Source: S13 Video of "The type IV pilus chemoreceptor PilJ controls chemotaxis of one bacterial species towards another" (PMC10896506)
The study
P. aeruginosa moves over surfaces by twitching, extending and retracting type IV pili. The authors mutate parts of the Pil-Chp system, including PilJ, its putative chemoreceptor, and film the bacteria alone or with Staphylococcus aureus to see how each change affects movement.

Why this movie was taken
It shows the mutant pilJ Q412A, E413A, in which a glutamine/glutamate pair at one predicted methylation site of PilJ is replaced by two alanines. It is a monoculture: no S. aureus was added. Live cells lie between a glass coverslip and an agarose pad. Single panel, phase contrast, 100x oil objective; bacteria look dark and there is no fluorescent marker. Images were taken every 1 s; the movie keeps every 40th frame (about 40 s apart), played at 50 ms per frame. The printed clock (h:min:s, time after inoculation) runs from 2:20:00 to 5:00:01. Scale bar 10 µm. Another mutant's monoculture movie (S16) has the same timing; file order and caption point to S13.

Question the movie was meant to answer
How do cells with this PilJ change grow, arrange themselves and move over time when no other species is present?

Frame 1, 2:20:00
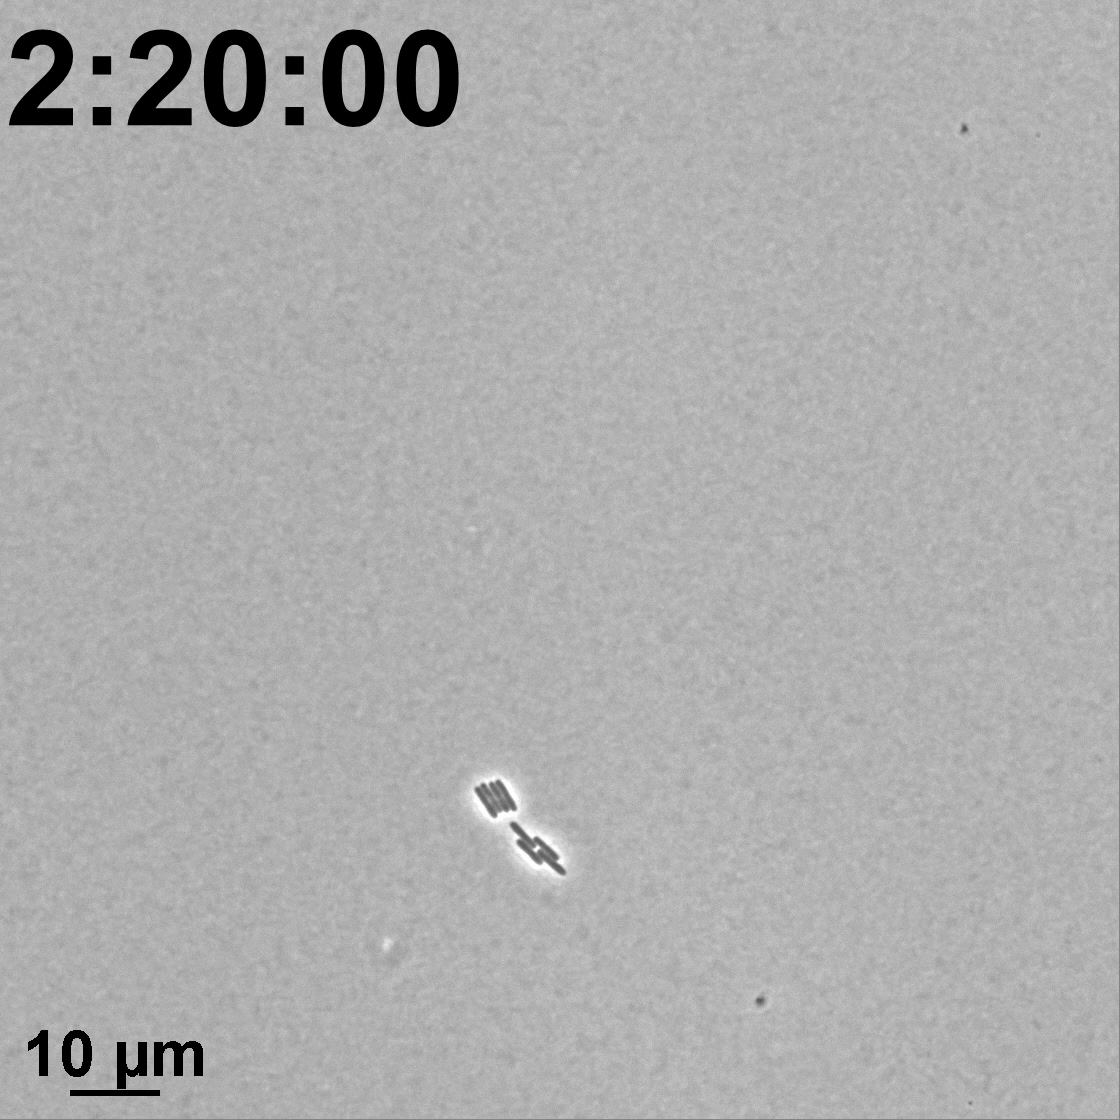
These *Pseudomonas aeruginosa* rods form a small founding microcolony that is growing but has not yet spread, pressed between glass and agarose. About eight cells sit in two touching or nearly touching groups: roughly four lie flank to flank as a compact raft, and the others form a staggered, end-overlapping chain. Two groups of about four fit three rounds of division from one founder in 2 h 20 min, though the ancestry was not filmed. The surrounding surface has no other cells, so the progeny have probably stayed beside their sisters so far; one frame cannot show whether they are twitching.

Twitching works by type IV pili that extend from a pole, attach and retract, powered by the motor ATPases PilB (extension) and PilT/PilU (retraction). From other work, PilJ signals through the kinase ChpA to the regulators PilG and PilH, tuning pilus activity, cAMP and reversals. Related chemoreceptors are reset by methylation of glutamates, with glutamine often mimicking the methylated state; PilK and ChpB are the likely enzymes here. Alanines at 412 and 413 remove one predicted site and may bias PilJ's signalling. Without *S. aureus*, the movie tests baseline behaviour: whether daughters remain packed as a raft or leave it, singly or in groups.

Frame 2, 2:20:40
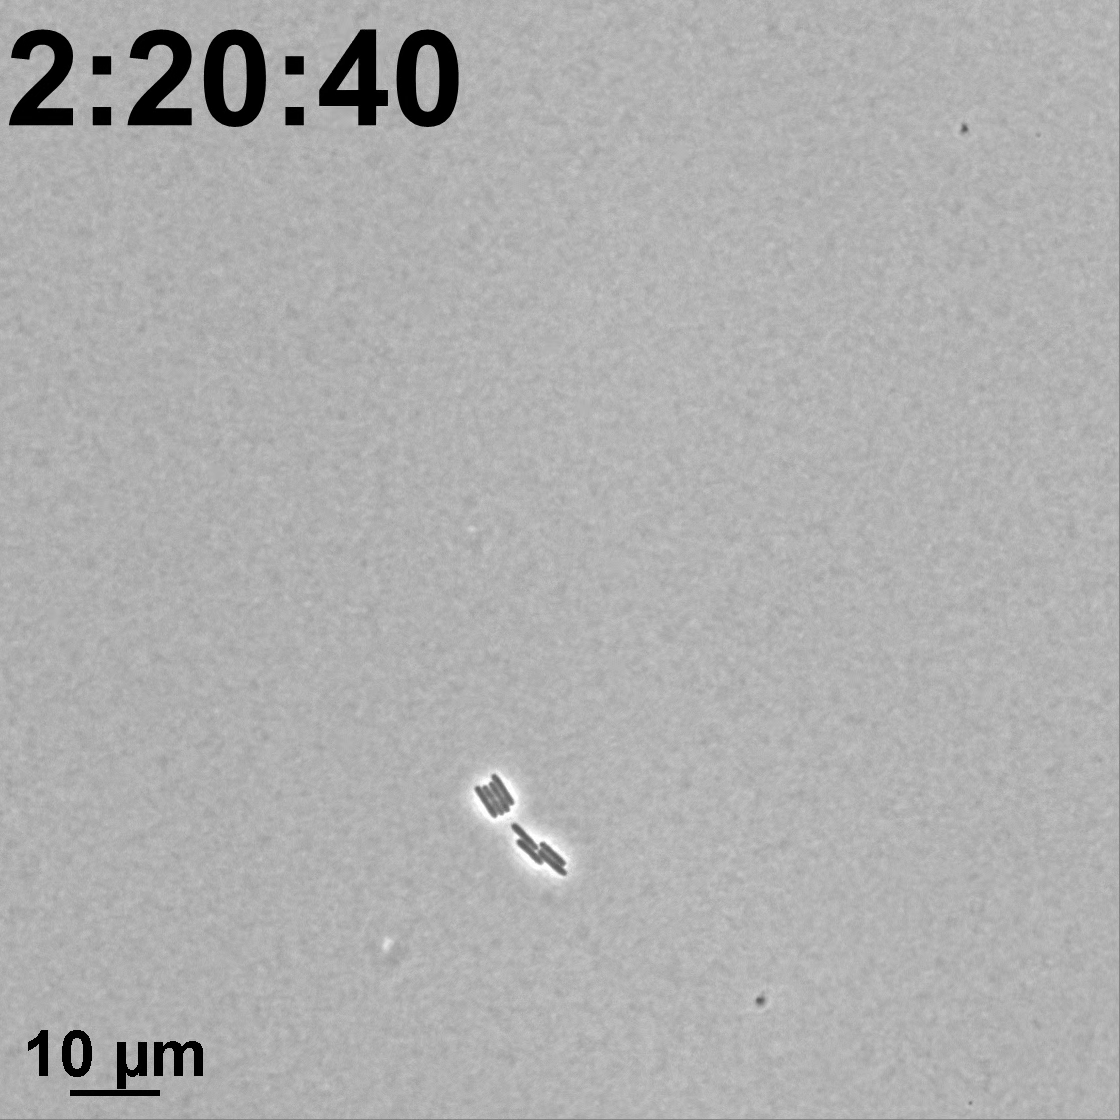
Individual cells are already moving within the microcolony, so this mutant probably has working type IV pili. In 40 s one rod in the raft has slid lengthwise past its sisters, so its pole now sticks out of a previously nearly flush edge. In the chain, rods at the end farther from the raft have shifted along their flanks into a tighter side-by-side pair, narrowing the gap between them.

These displacements are roughly a micrometre or a little less. Growth cannot explain that: even a cell doubling every 40 to 45 min would lengthen by only a few hundredths of a micrometre in this time. Lengthwise sliding fits pili pulling from a pole, although sudden release of growth stress between adhering cells could also shift rods, and the pili are not visible here. No cell has left either group, so the movement so far rearranges sisters without dispersing them. Whether the PilJ change affects this cannot be judged yet.

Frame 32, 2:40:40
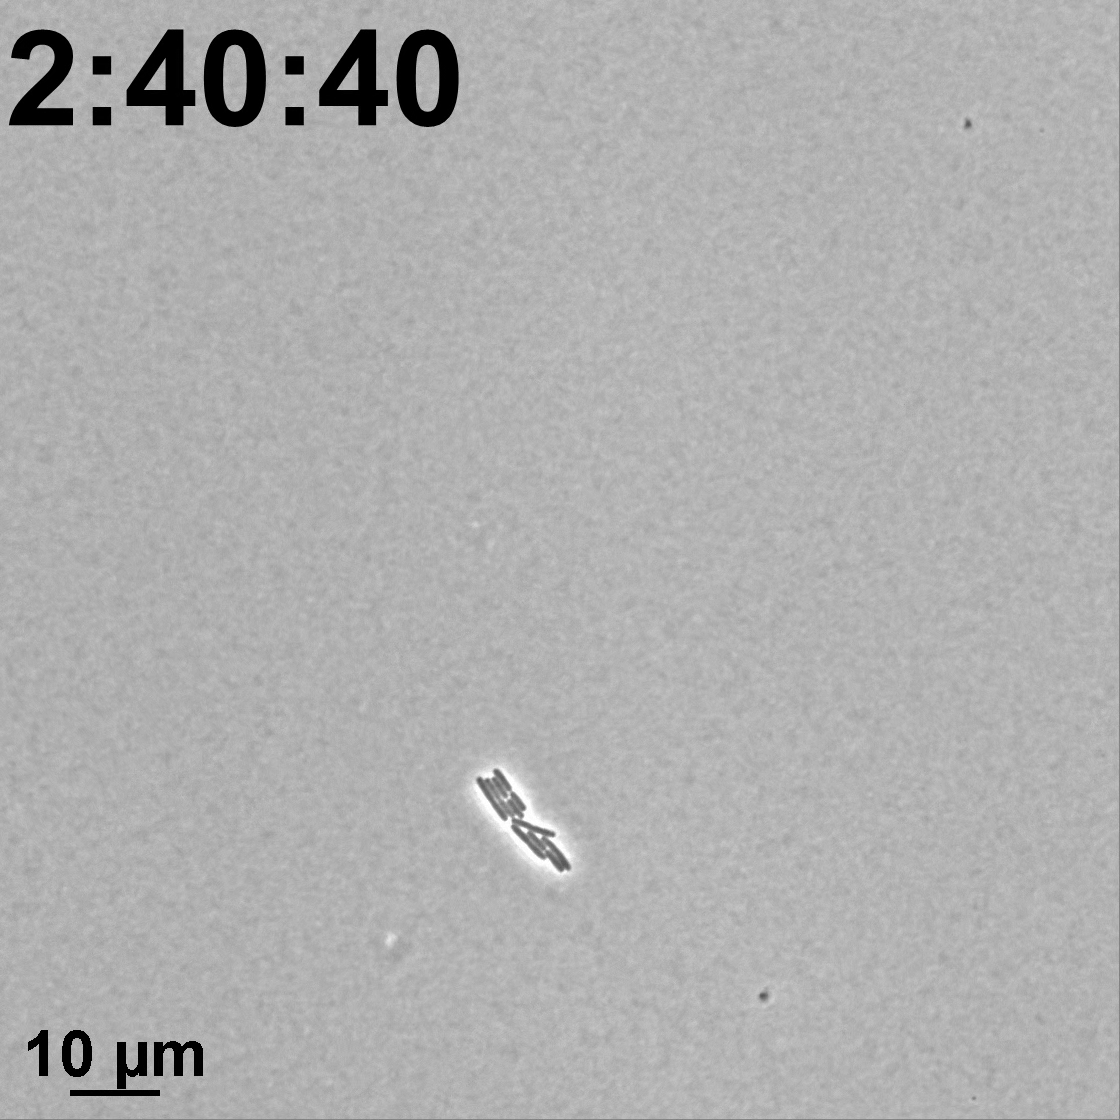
The microcolony joins up, grows and begins to divide rather than spreading. The first contact between the groups comes from movement: by 2:24:40 the chain's nearest rod has slid about 1.5 µm lengthwise until its pole meets the raft, too far and too fast for growth. Growth then thickens the link. From about 2:30 the raft's rods open narrow gaps at midcell and become short cells lying end to end, so division is under way, although tight packing makes an exact count unreliable. The cluster's outer ends have hardly moved.

The cells also keep changing places. In the chain, rods splay and close again around 2:37, and by the end one rod near the junction has swung away from its neighbours, opening a small wedge while one pole stays in contact. A pilus pulling on the free pole could pivot it this way, but elongating neighbours pushing on a cell held at one end could do the same. No cell has left, so any twitching here still produces local reshuffling, not dispersal. Without a parental strain to compare, this cohesion cannot yet be attributed to the PilJ change.

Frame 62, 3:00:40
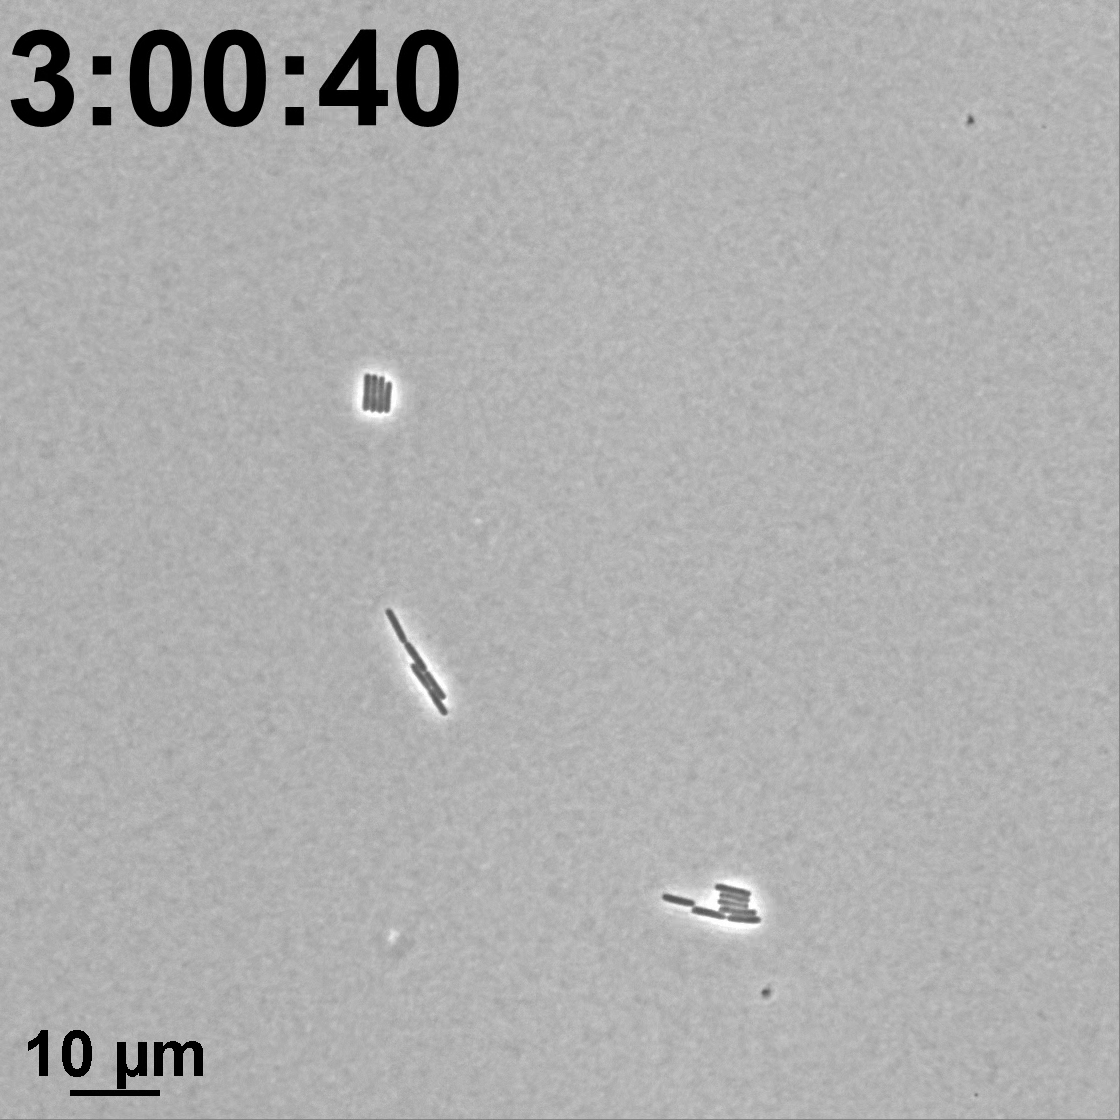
The microcolony has broken up, and this PilJ mutant can clearly twitch. Its rods first slide out at both ends, stretching the cluster into a thin chain; between 2:50:40 and 2:54:00 the chain parts and cells travel in opposite directions. The leading group covers about 45 µm in all, at roughly 7 µm/min at its fastest, before slowing. Growth cannot push detached cells this far, so retracting pili are almost certainly pulling them, and probably drove much of the earlier reshuffling.

Separation is often temporary. A rod trailing the leading group at an angle swings into line, leaving four cells flank to flank. Single or paired cells left between the outer groups catch up with one another and form an end-to-end chain. Pilus contacts between cells, or adhesion and capillary forces under the agarose, may favour this regrouping. About 15 or 16 rods are now present, roughly double the founders, so growth continues alongside dispersal in small groups.

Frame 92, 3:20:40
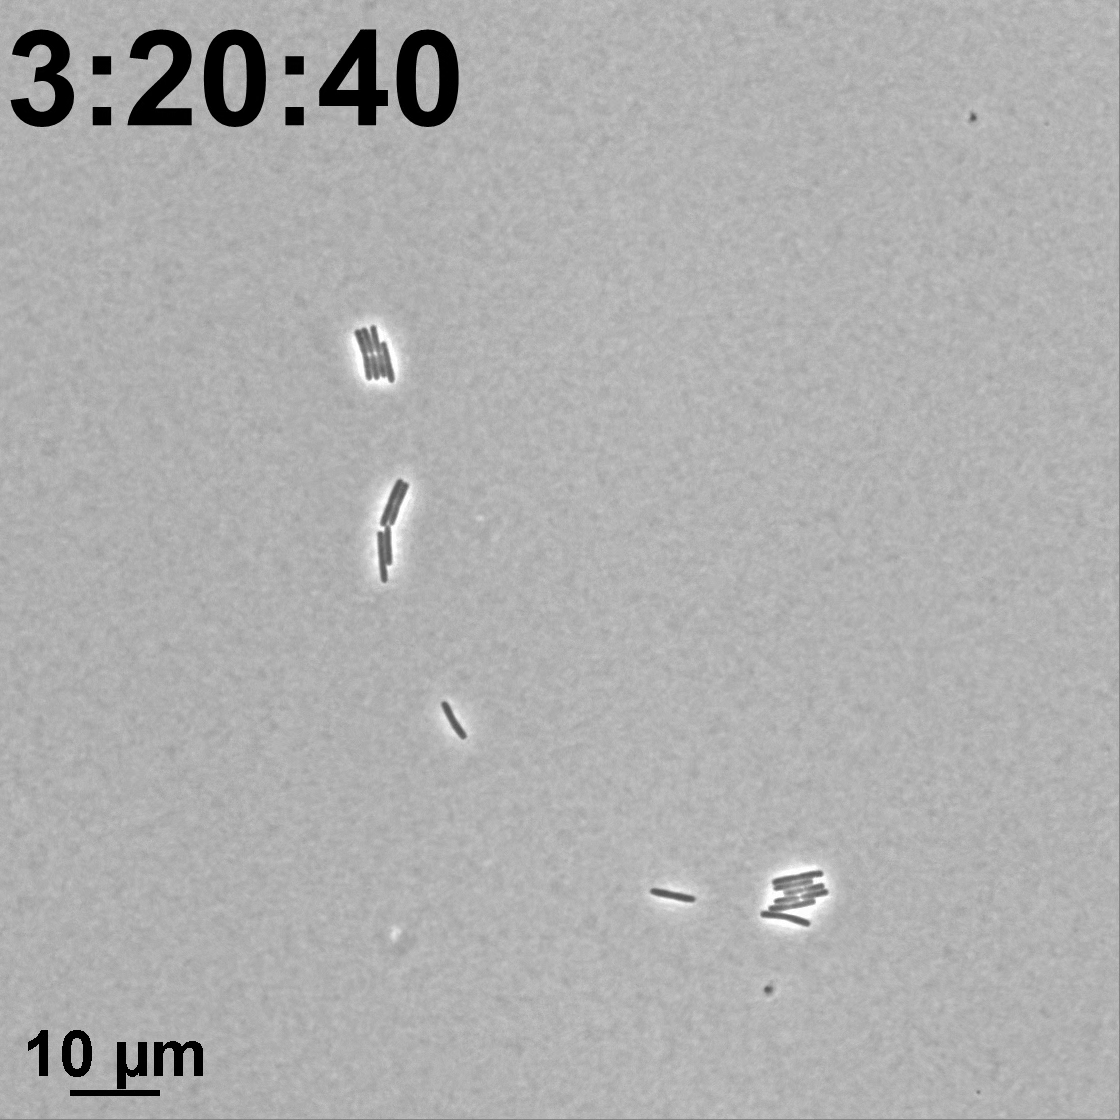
The bacteria twitch in bursts separated by local reshuffling, and they keep growing. In the first few minutes the end-to-end chain splits: three rods travel roughly 14 µm toward the leading raft, at about 4 µm/min, leaving two behind. One of those two then crosses the gap alone and has joined them by 3:10:40, making two pairs; its partner stays put. The farthest group likewise moves several micrometres away from one trailing rod. Travel then largely stops, although a rod in the paired group swings out around 3:12:40 and again around 3:17, and is aligned again by 3:20:40.

Crossing open surface alone shows a single cell needs no neighbours to pull itself. Following the others' route could reflect deposited exopolysaccharide, as reported in other *P. aeruginosa* work, or chance.

The stationary trailing rod lengthens from about 3.6 to 4.9 µm, implying a doubling time near 45 minutes. Pausing therefore does not mean poor growth. Cell number has changed little, so many rods are probably approaching division together.

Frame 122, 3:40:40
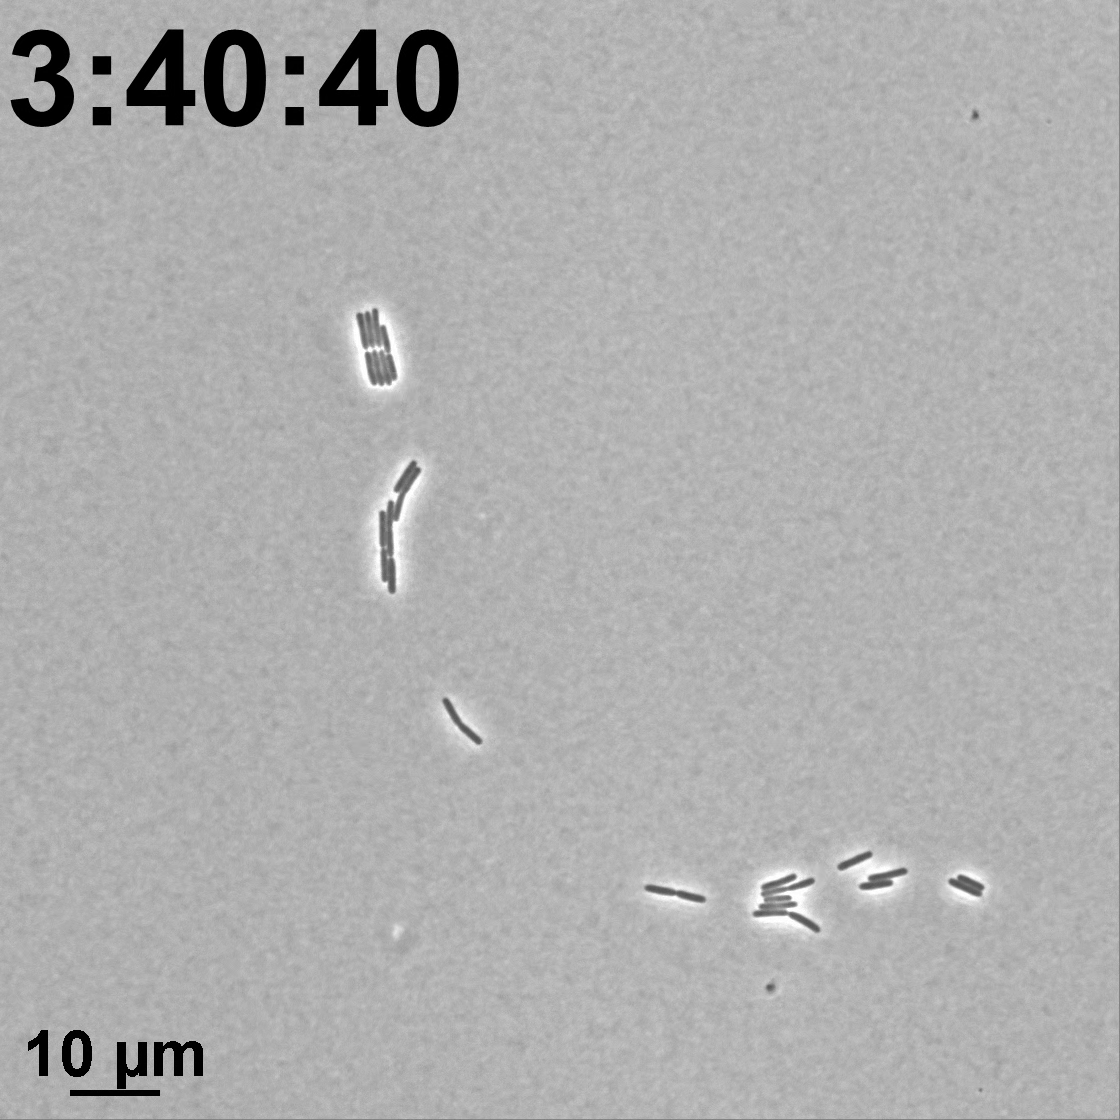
A wave of division sweeps through the bacteria, and some short daughters then twitch away. The four-rod raft constricts at midcell and resolves into two tiers of about four daughters; these skew apart around 3:30:40, then realign by 3:40:40. The paired rods divide too, sliding into a longer staggered chain. The trailing rod has become two daughters, still end to end. The isolated rod is about 6.5 µm long and sharply kinked, so it is probably finishing division. With roughly 30 cells, the population has about doubled since 3:00:40, supporting the earlier 45-minute estimate and near-synchrony.

Only the farthest group disperses. After 3:32:40 about four short rods stream out as one packet, averaging 2.5 µm/min with steps near 4 µm/min. The packet then splits: a leading pair stops by 3:39:20, about 16 µm from its start, with two rods behind it, and a fifth rod follows alone while its relatives stay. Division may free rods to move, but it is not sufficient, since the other groups divided and stayed. Differences in pilus activity, perhaps through unequal cAMP signalling, or in local adhesion could decide who leaves.

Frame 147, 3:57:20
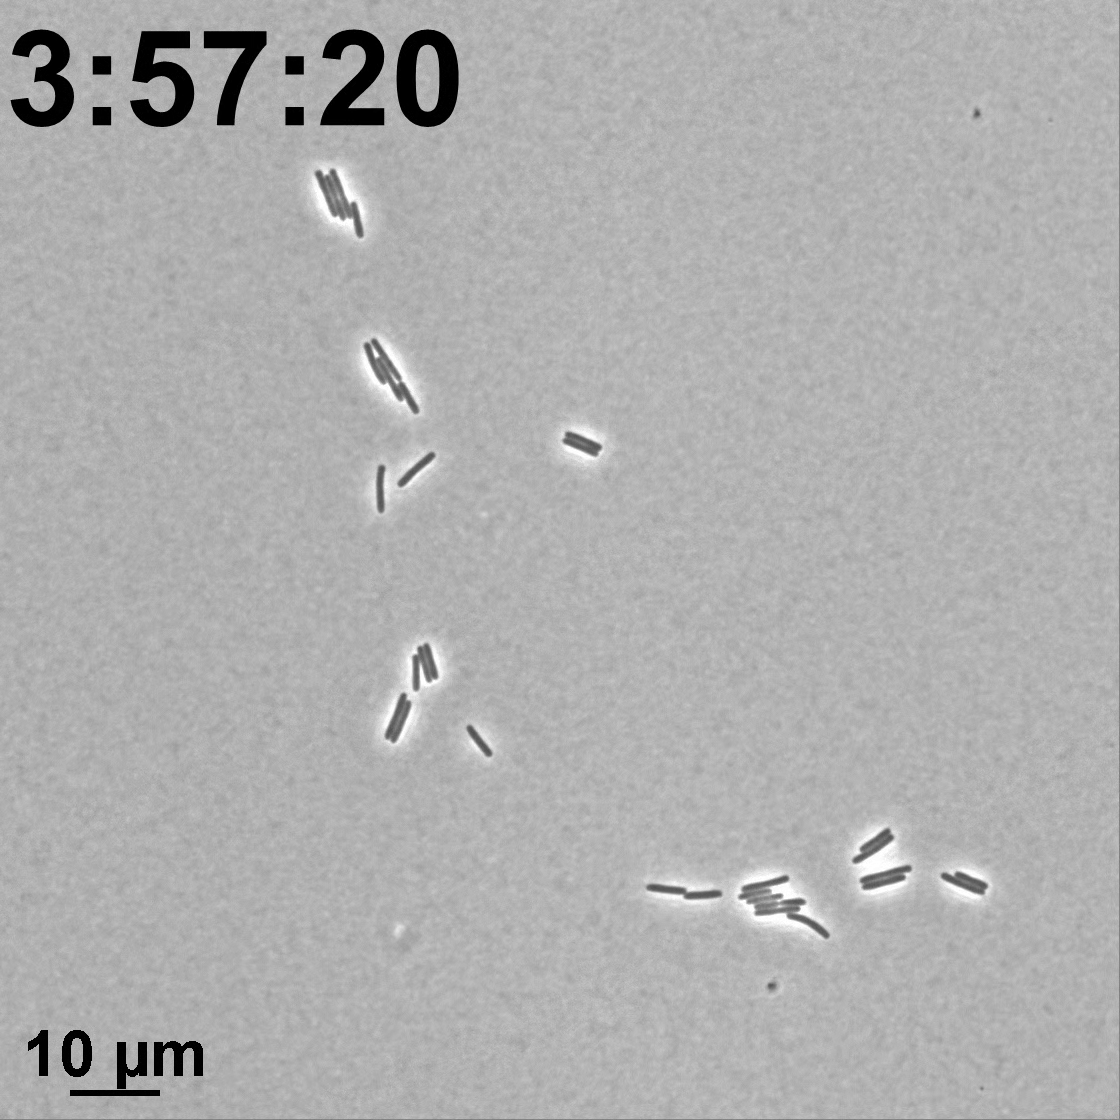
The groups that stayed put after dividing now disperse, while the farthest group, which moved first, becomes mostly quiet. Their delay therefore reflected timing, not inability, and the earlier hint of lasting differences between groups weakens. The raft parts near its division plane into two foursomes, and the leading one advances about 15 µm. The chain breaks up mostly as pairs: one leaves early and slowly toward the isolated rod, and two later ones head in opposite directions at roughly 5 to 6 µm/min. One of these crosses nearly 20 µm of apparently uncolonised surface, so an older trail is not required.

Partners are also gained. The isolated rod finishes dividing, and one daughter moves off about 4 µm and is soon part of a trio with a passing pair. In the farthest group, one rod slips out to lie beside a lone relative. Side-by-side adhesion, perhaps through pili, could let neighbours travel together. Many rods lengthen by roughly a quarter without an obvious new division wave, so pili, not growth, drive this spread.

